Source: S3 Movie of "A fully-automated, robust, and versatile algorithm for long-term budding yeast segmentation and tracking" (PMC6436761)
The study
The authors develop a program that finds the outline of each budding yeast cell in time-lapse images and follows it over time, and test it on different cell shapes, objectives and imaging methods. It works backwards, using each segmented frame as the seed for the preceding time point.

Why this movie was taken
It is the no-pheromone (0 nM α-factor) case in a series of cln1 cln2 cln3 cells given 0 to 12 nM mating pheromone. These cells lack the G1 cyclins CLN1 and CLN3; CLN2 is expressed conditionally from a MET3 promoter. Methods state 1 h in SCD medium, then 5.5 h in SCD with 10X methionine to arrest the cell cycle; the caption mentions only SCD, so the methionine step is not certain here. Cells are in a microfluidic chamber at 25°C, 63X phase contrast, one image every 1.5 min for about 6.5 h. Left: phase image with computed cell outlines, colours distinguishing individual cells. Right: same phase image alone. No fluorescence is shown; no scale bar.

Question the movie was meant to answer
How do the computed outlines compare with the cells visible in phase, over time, in this mutant without pheromone?

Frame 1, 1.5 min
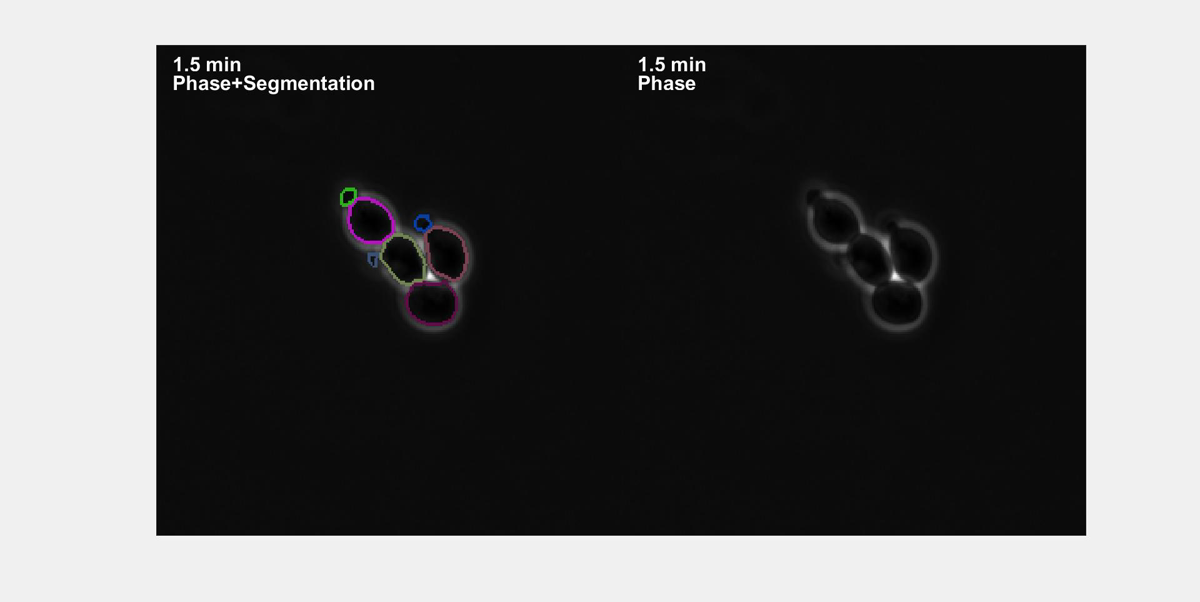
Budding yeast commit to division at Start, when G1 cyclins (Cln1-3) bind the kinase Cdc28, switch on the G1/S genes and help Cdc42 and actin focus growth at one site on the cortex, where a bud emerges. These cells lack CLN1 and CLN3, so Start depends on CLN2 driven by the MET3 promoter, which is active without methionine and repressed by it. If methionine is added after the first hour, as the Methods state, cells already past Start should finish their cycle and then arrest unbudded in G1 while still growing. With no α-factor to trigger polarised mating projections, this is the baseline for cell shape in the series, and it tests whether outlines computed backwards in time follow real cells.

At present the small cluster is probably still cycling on CLN2. Two of the four large cells carry small buds, so they passed Start before filming began. The middle cell has a tiny outline beside it that matches only a faint feature in phase; it is probably a very young bud, traced back from later frames. The lowest cell shows no bud, which fits G1, although a bud hidden above or below it cannot be excluded. All four bodies are smooth and ovoid, with no mating projection.

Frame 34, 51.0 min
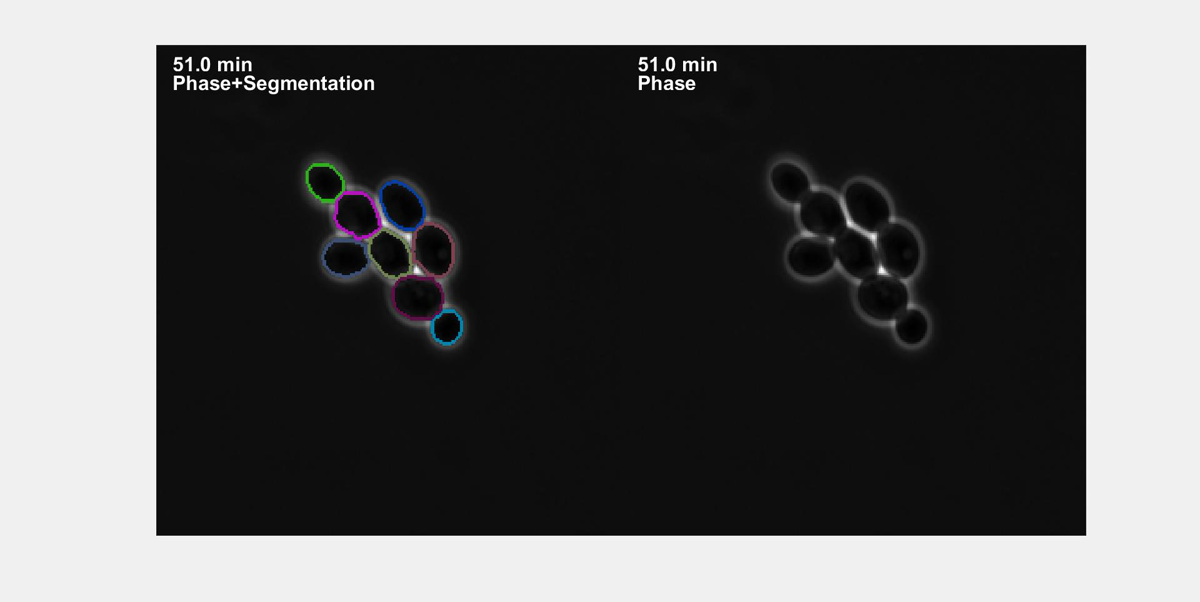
All four cells are now past Start and are putting their growth into buds, so CLN2 is evidently enough to drive the cycle here. The lowest cell, unbudded at first, forms a corner on its cortex by about 6 min and a distinct small bud by 15 min, which then rounds up and enlarges. The three older buds expand steadily, two approaching their mothers' size, while the mother bodies hardly change. This is expected when actin cables deliver secretory vesicles carrying membrane and wall enzymes mainly to the bud. The buds' ovoid shapes fit the known switch from tip to all-round growth driven by mitotic Clb-Cdc28.

The faint feature beside the middle cell was indeed a bud. Some older pairs may be nearing mitosis or division, but phase shows neither nuclei nor septa. The outlines follow the growing buds well, although the lowest cell's nascent bud was first included in its mother's outline, gaining its own at about 21 min.

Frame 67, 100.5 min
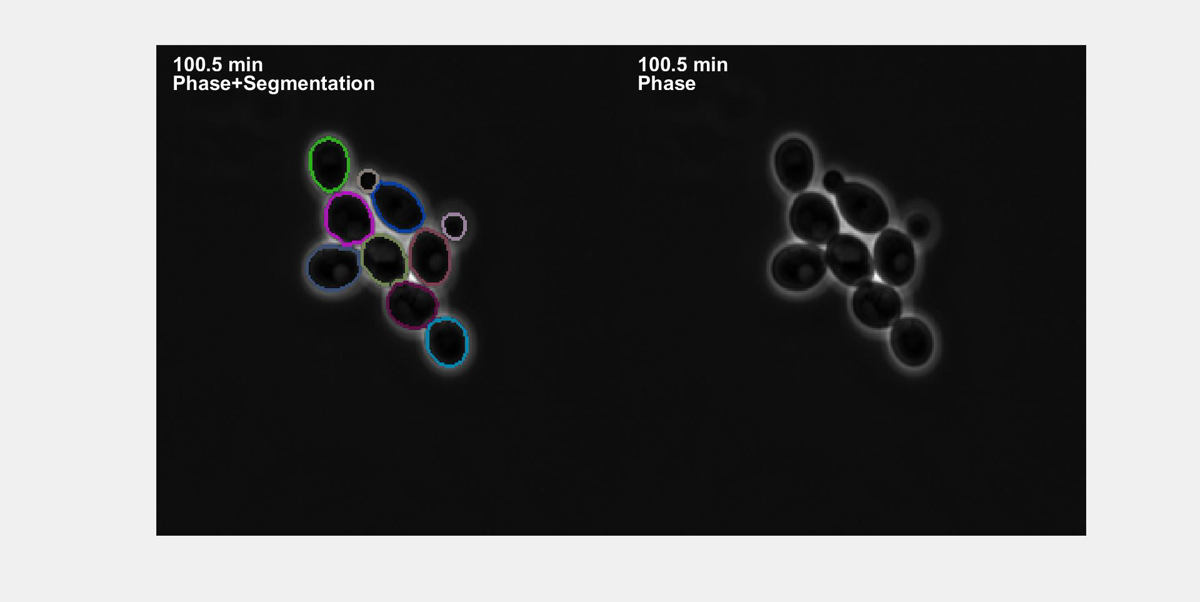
The right-hand mother and her first bud have both started a new budding round. Their pairing can be followed from the start, so they have evidently divided and passed Start again almost together, without the usual daughter delay. The daughter, uppermost of the two, sharpens at her free end by 81 min, carries a tiny bud there by 88.5 min, and has a rounded bud by 100.5 min. A second bud appears at about the same time beside her mother. It is dim and blurred, probably lying out of focus, so its attachment is unclear.

This does not yet settle the methionine question. Start precedes visible budding, so these cells could have committed before a repression at 60 min, or CLN2 may still be on. The end buds of the other lineages enlarge towards their mothers' size without rebudding. Pale round bodies becoming clearer in several cells are probably vacuoles.

The outlines catch both new buds, but the first pointed outgrowth is initially merged with its mother, and the blurred bud's early contour is ragged.

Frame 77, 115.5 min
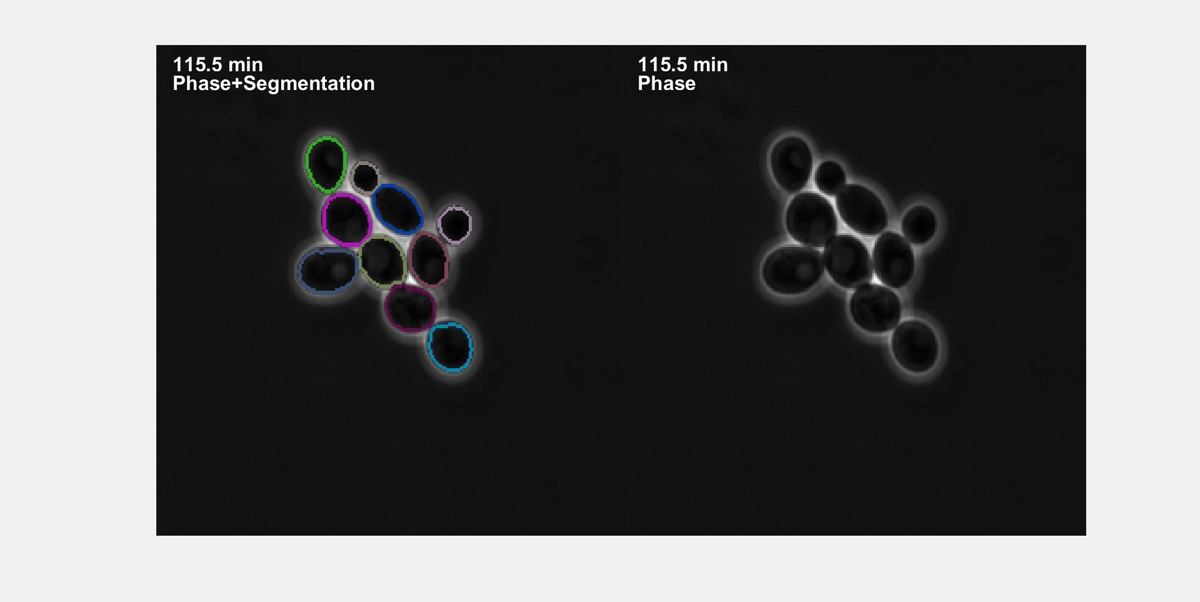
The two cells that re-entered the cycle are channelling growth into their new buds. The uppermost one's bud widens by about 40% while its mother barely changes. The neighbouring bud, dim and blurred before, darkens and gains a clear edge against the lower cell, so it has probably grown into the focal plane, which strengthens the case that it is that cell's bud.

No further bud emerges. The lower-left cell instead lengthens at its free pole by roughly 10-15% with no neck, and the lowest cell enlarges slightly. This fits bud-derived cells continuing to grow, either before mitosis or in G1 with too little Cln for Start. The smooth, blunt end does not look like a mating projection, though a very early bud there cannot be excluded. The absence of new buds fits methionine repression from 60 min, but 15 minutes is too short to show arrest.

The outlines follow both buds and the elongating cell well.

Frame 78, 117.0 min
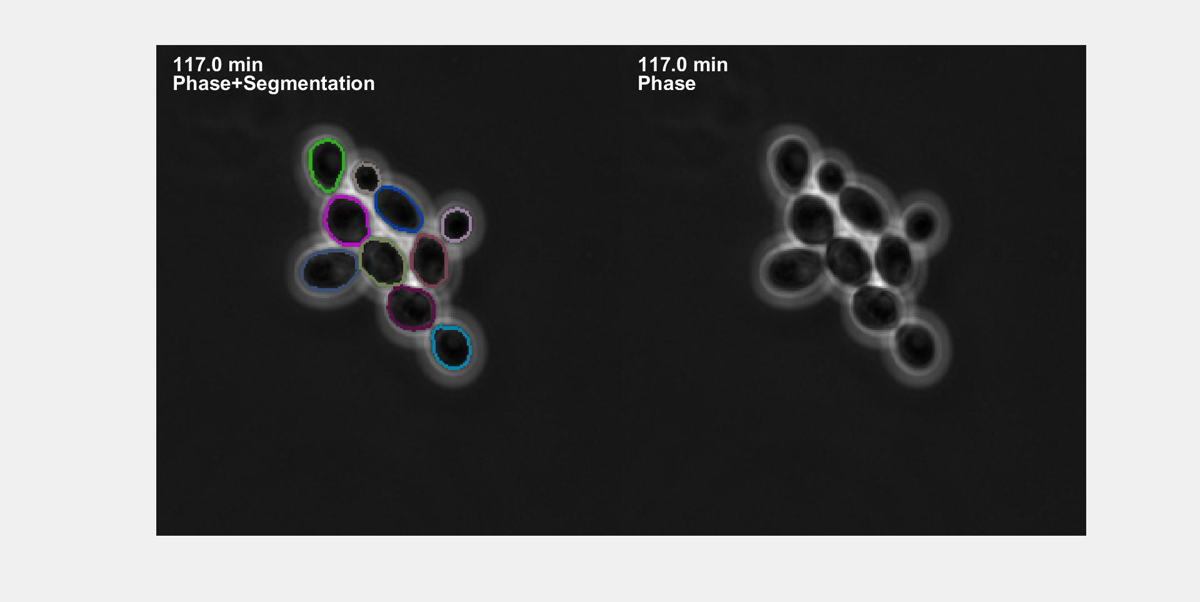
The cells show no detectable biological change in these 1.5 minutes: the same ten bodies remain in place, including the two young buds, and no new bud or projection appears. Yeast bud growth is slow enough that one interval should add only a sliver of surface.

All the cells do look smaller at once, but this is most likely a focus shift, since their halos broaden and their edges double while their centres stay put. Sudden water loss in a hyperosmotic medium can shrink yeast within a minute and cannot be strictly excluded, but it would not by itself explain the wider halos. The pale vacuole-like bodies fade in some cells and sharpen in others, as expected if the focal plane has moved.

The outlines tighten with the dark interiors, so their smaller areas should not be read as lost volume. The same caution weakens my earlier inference that the blurred bud grew into focus; refocusing might have contributed.

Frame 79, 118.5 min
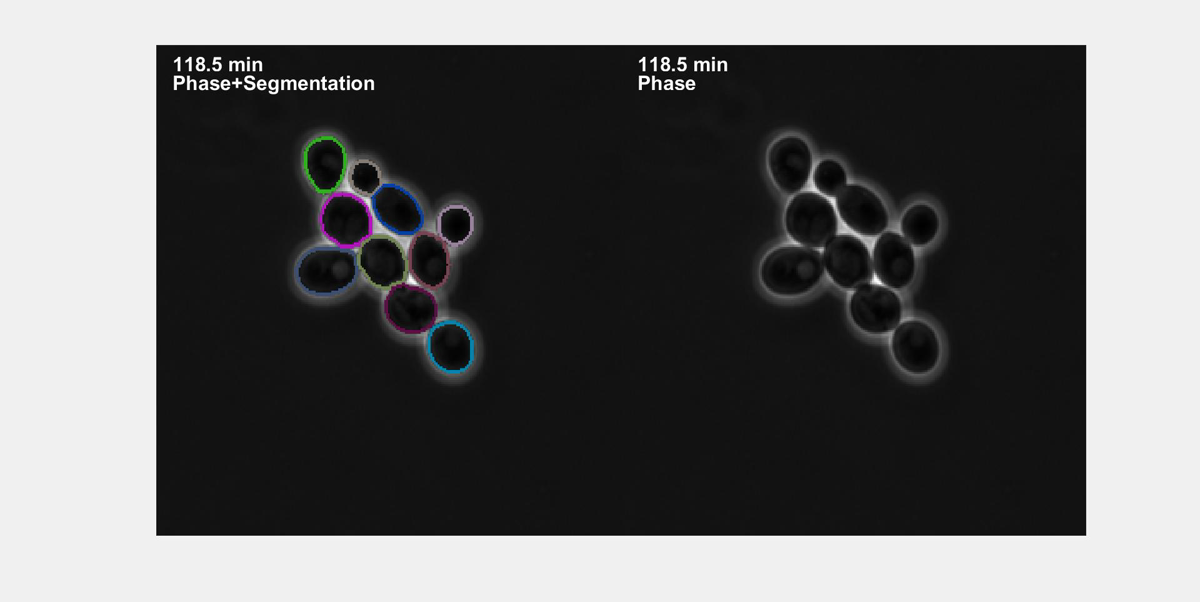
The cells show no detectable growth or division in these 1.5 minutes. All regain their apparent size together as their halos narrow and doubled edges become single, which supports a brief focus shift at 117.0 min rather than water loss. Yeast recovering from hyperosmotic stress by accumulating glycerol typically need tens of minutes; a brief osmotic pulse that was quickly removed could reverse this fast, but would not readily explain the halos.

The lower-left cell now shows a distinct round pale body near its inner end, and the right-hand mother shows one too. These are probably vacuoles brought back into focus, not newly formed. That mother's young bud is sharply defined and appears to touch her, supporting the pairing, though no neck is resolved. The lower-left cell's free end remains smooth, without a bud or projection.

The outlines widen with the restored edges, so this jump is not growth.

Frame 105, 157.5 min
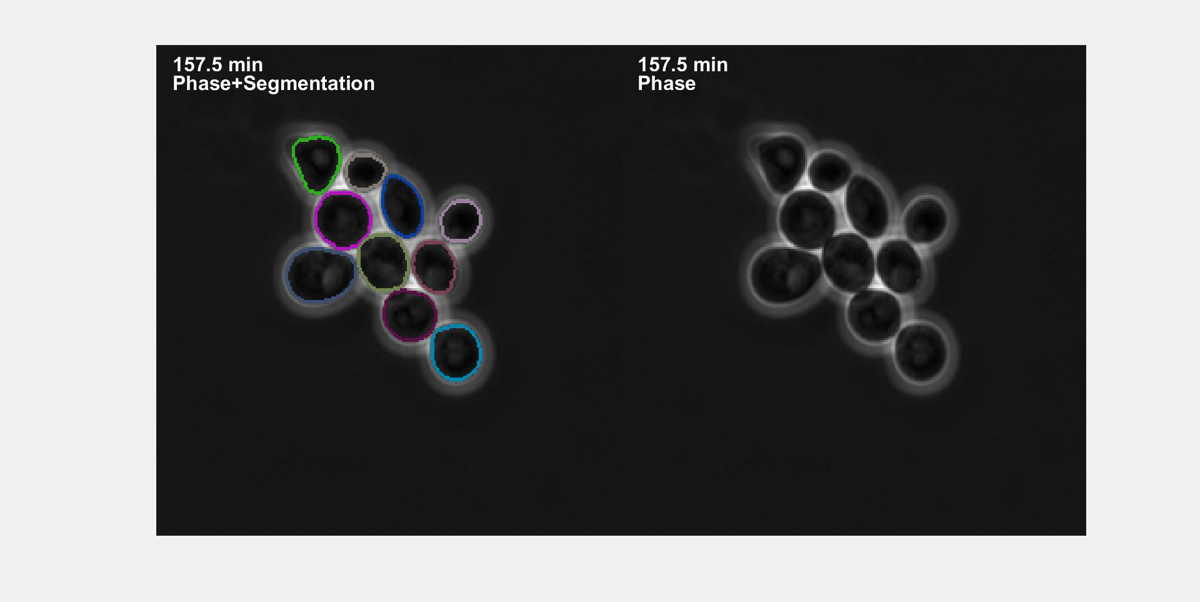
Most cells keep growing without budding, which strengthens the case that CLN2 is now off. The same ten bodies persist, and no clear new bud has appeared since about 100 min. The unbudded large cells enlarge most: the lower-left one gains about a third in outlined area and its neighbours roughly a quarter, whereas the two budded mothers hardly grow while their buds expand. Cln-depleted cells are known to stall before Start while still making protein and cell wall, so they enlarge in G1; neither DNA content nor CLN2 is visible here.

The uppermost budded mother then separates from her bud. A thin neck still joins them at 150 min; by 151.5 min it is gone, a gap has opened, and both partners have swung round without changing size. Such an abrupt release after slow growth probably means that enzymes digested the septum, about an hour after this bud emerged.

The upper-left cell develops an outward corner, with a dim lobe beyond it in phase from about 140 min. It could be local wall growth or an out-of-focus bud, which would count against full arrest. With no added α-factor, a mating projection is unlikely. The outline captures the corner but leaves out the dim lobe.

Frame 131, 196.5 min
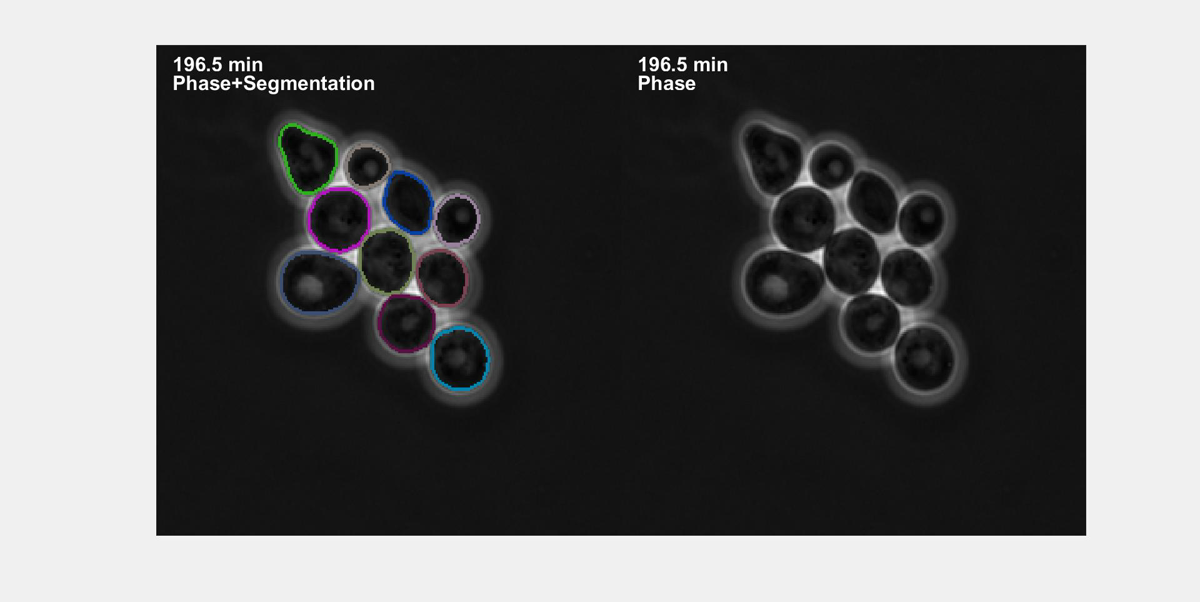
All ten cells now enlarge without a new bud, about 95 minutes after the last budding event, which strengthens the case for arrest before Start with CLN2 repressed. Most widen by roughly 10%, now including the two mothers that hardly grew while feeding their late buds. Both partners of each pair grow, as expected once they have divided and entered G1; the upper pair has visibly separated, while no septum is resolved in the other. The small cells also round up, and each shows a clearer pale body, probably a vacuole.

The upper-left cell is the exception to even expansion. Its dim lobe darkens and becomes a tapered, neckless extension of the cell, so an out-of-focus bud is now less likely than I suggested. Secretion may remain focused there by residual Cdc42 polarity. It resembles a mating projection, but no pheromone was added, and shape cannot reveal the signal.

The outline includes the lobe from about 171 min, so part of that cell's apparent gain is the contour catching up.

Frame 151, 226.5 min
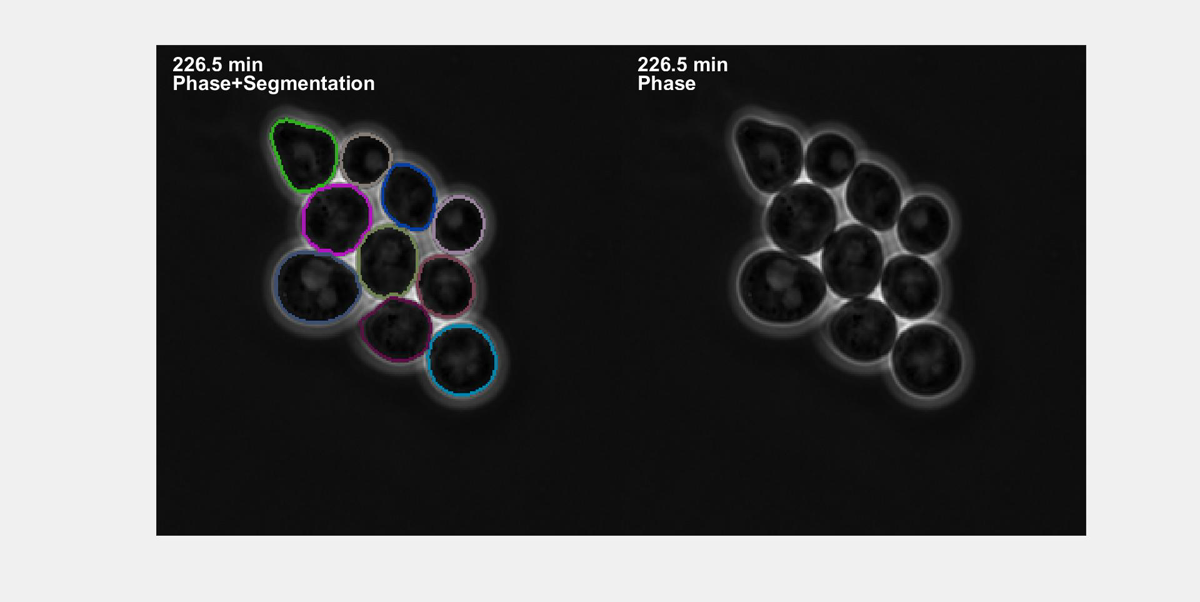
All ten cells continue enlarging in what is probably a G1 arrest, still with no clear new bud about 125 min after the last one. Most widen by roughly 10-20%, so wall and membrane synthesis evidently continues without Start.

The cell above the lowest one now grows unevenly. It was nearly round, but from about 211 min it extends on its free side into a broad shoulder, making it about a fifth longer along that axis. It has no neck, so this looks like loosely focused secretion rather than a bud, although a very early bud is possible. The upper-left cell's extension meanwhile broadens and blunts. Cln2-Cdc28 is known to restrain pheromone signalling through Ste5, so its loss might permit weak basal signalling, but residual Cdc42 polarity alone could suffice.

The lower-left cell's pale body goes from round to elongated to multilobed within minutes. If it is a vacuole, this could be reshaping, fission and fusion, or lobes moving through focus. The outlines follow the new shoulder well.

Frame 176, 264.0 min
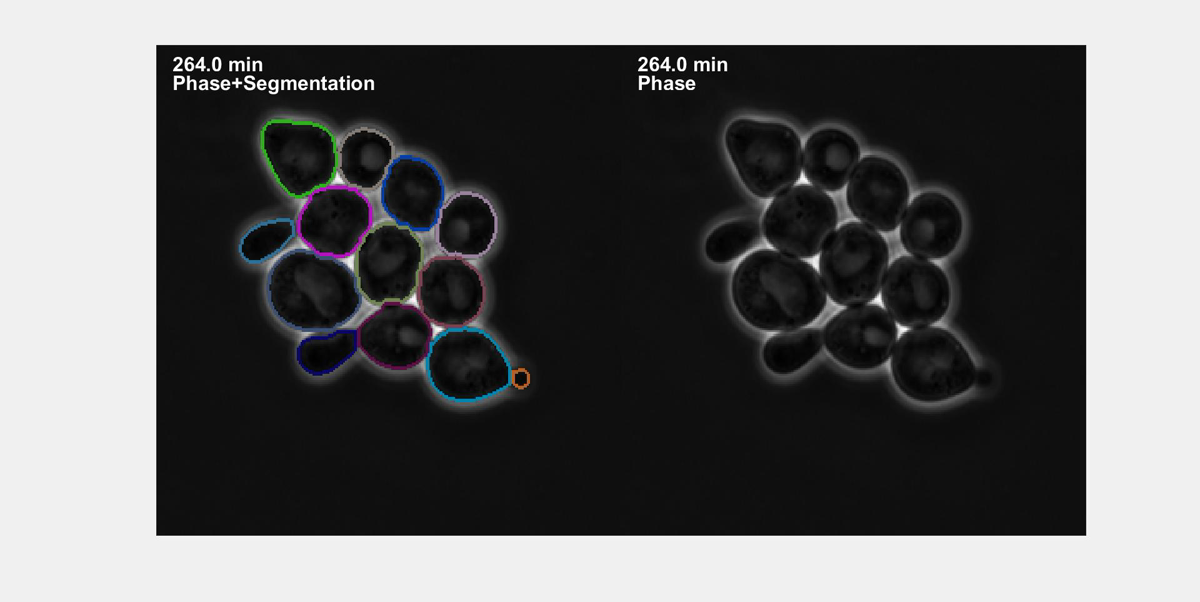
Three cells now break out of what looked like a G1 arrest, so the block before Start is leaky or was only a long delay. The cell above the lowest one buds first, by 232.5 min, from its shouldered side. My "loosely focused secretion" there was therefore probably polarised growth leading up to this bud. The large cell above the lower-left one follows, with a faint bud by 238.5 min. The lowest cell stays rounded until about 244 min, draws out to a point by 254 min and carries a tiny bud from about 259 min.

Leaky MET3-CLN2 expression might slowly accumulate enough Cln2 in enlarged cells; without methionine, slow cycling is possible. Size alone is not enough, because the largest cell, at lower left, remains unbudded.

The first two buds are elongated, about 1.9 times longer than wide at a size where the early buds were nearly round. The cause is open: weak Cln2 might delay Sic1 destruction and Clb-Cdc28 activation, but continuous high Cln also elongates yeast in other work (PMC2797597). The outlines pick up the second bud late and initially merge the third's tip with its mother.

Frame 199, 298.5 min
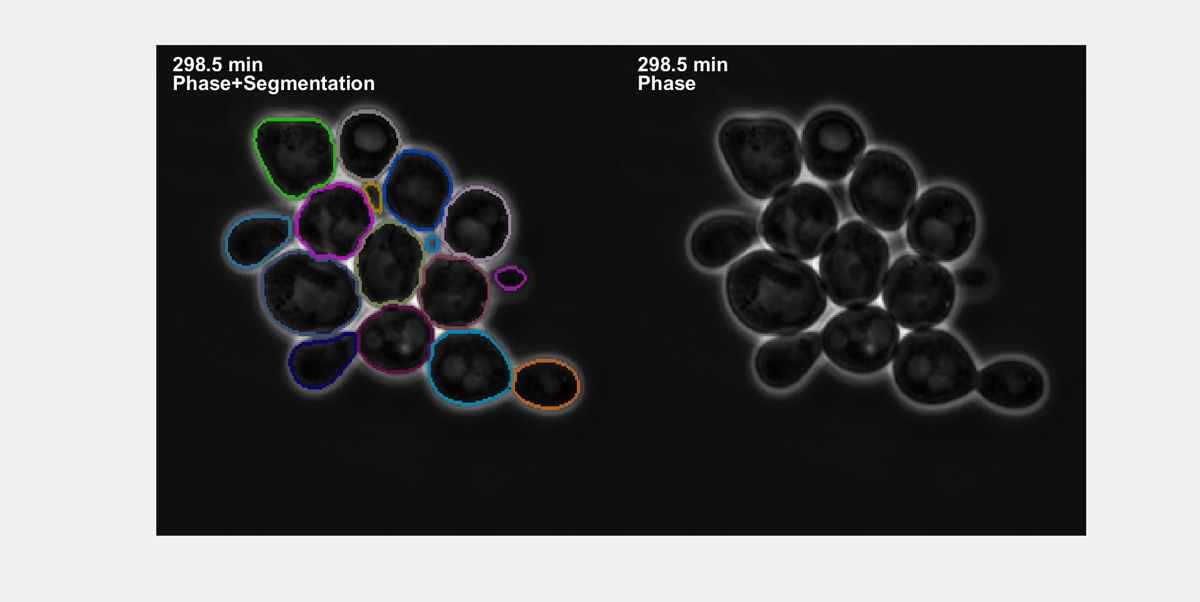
More cells are probably passing Start, so the G1 block looks increasingly leaky, if methionine was added at all. The lowest cell now puts nearly all its growth into its bud, which mainly lengthens until about 286 min and then mostly widens, while the mother barely enlarges. That order fits tip growth giving way to all-round growth, probably as Clb-Cdc28 rises. The two earlier buds also broaden, mostly at their far ends and more slowly, so the prolonged tip growth I suggested is at most temporary.

A dim body appears beside the right-hand cell from about 292.5 min and is distinct by 298.5 min, probably an out-of-focus bud. Another grows in the gap beneath the small top cell, which shifts outward late, as if pushed; its mother is unclear. A third tiny outline, in a gap farther right, hardly grows and may not be a bud.

The largest cell, at lower left, still has no clear bud, so passage through Start remains uneven despite size.

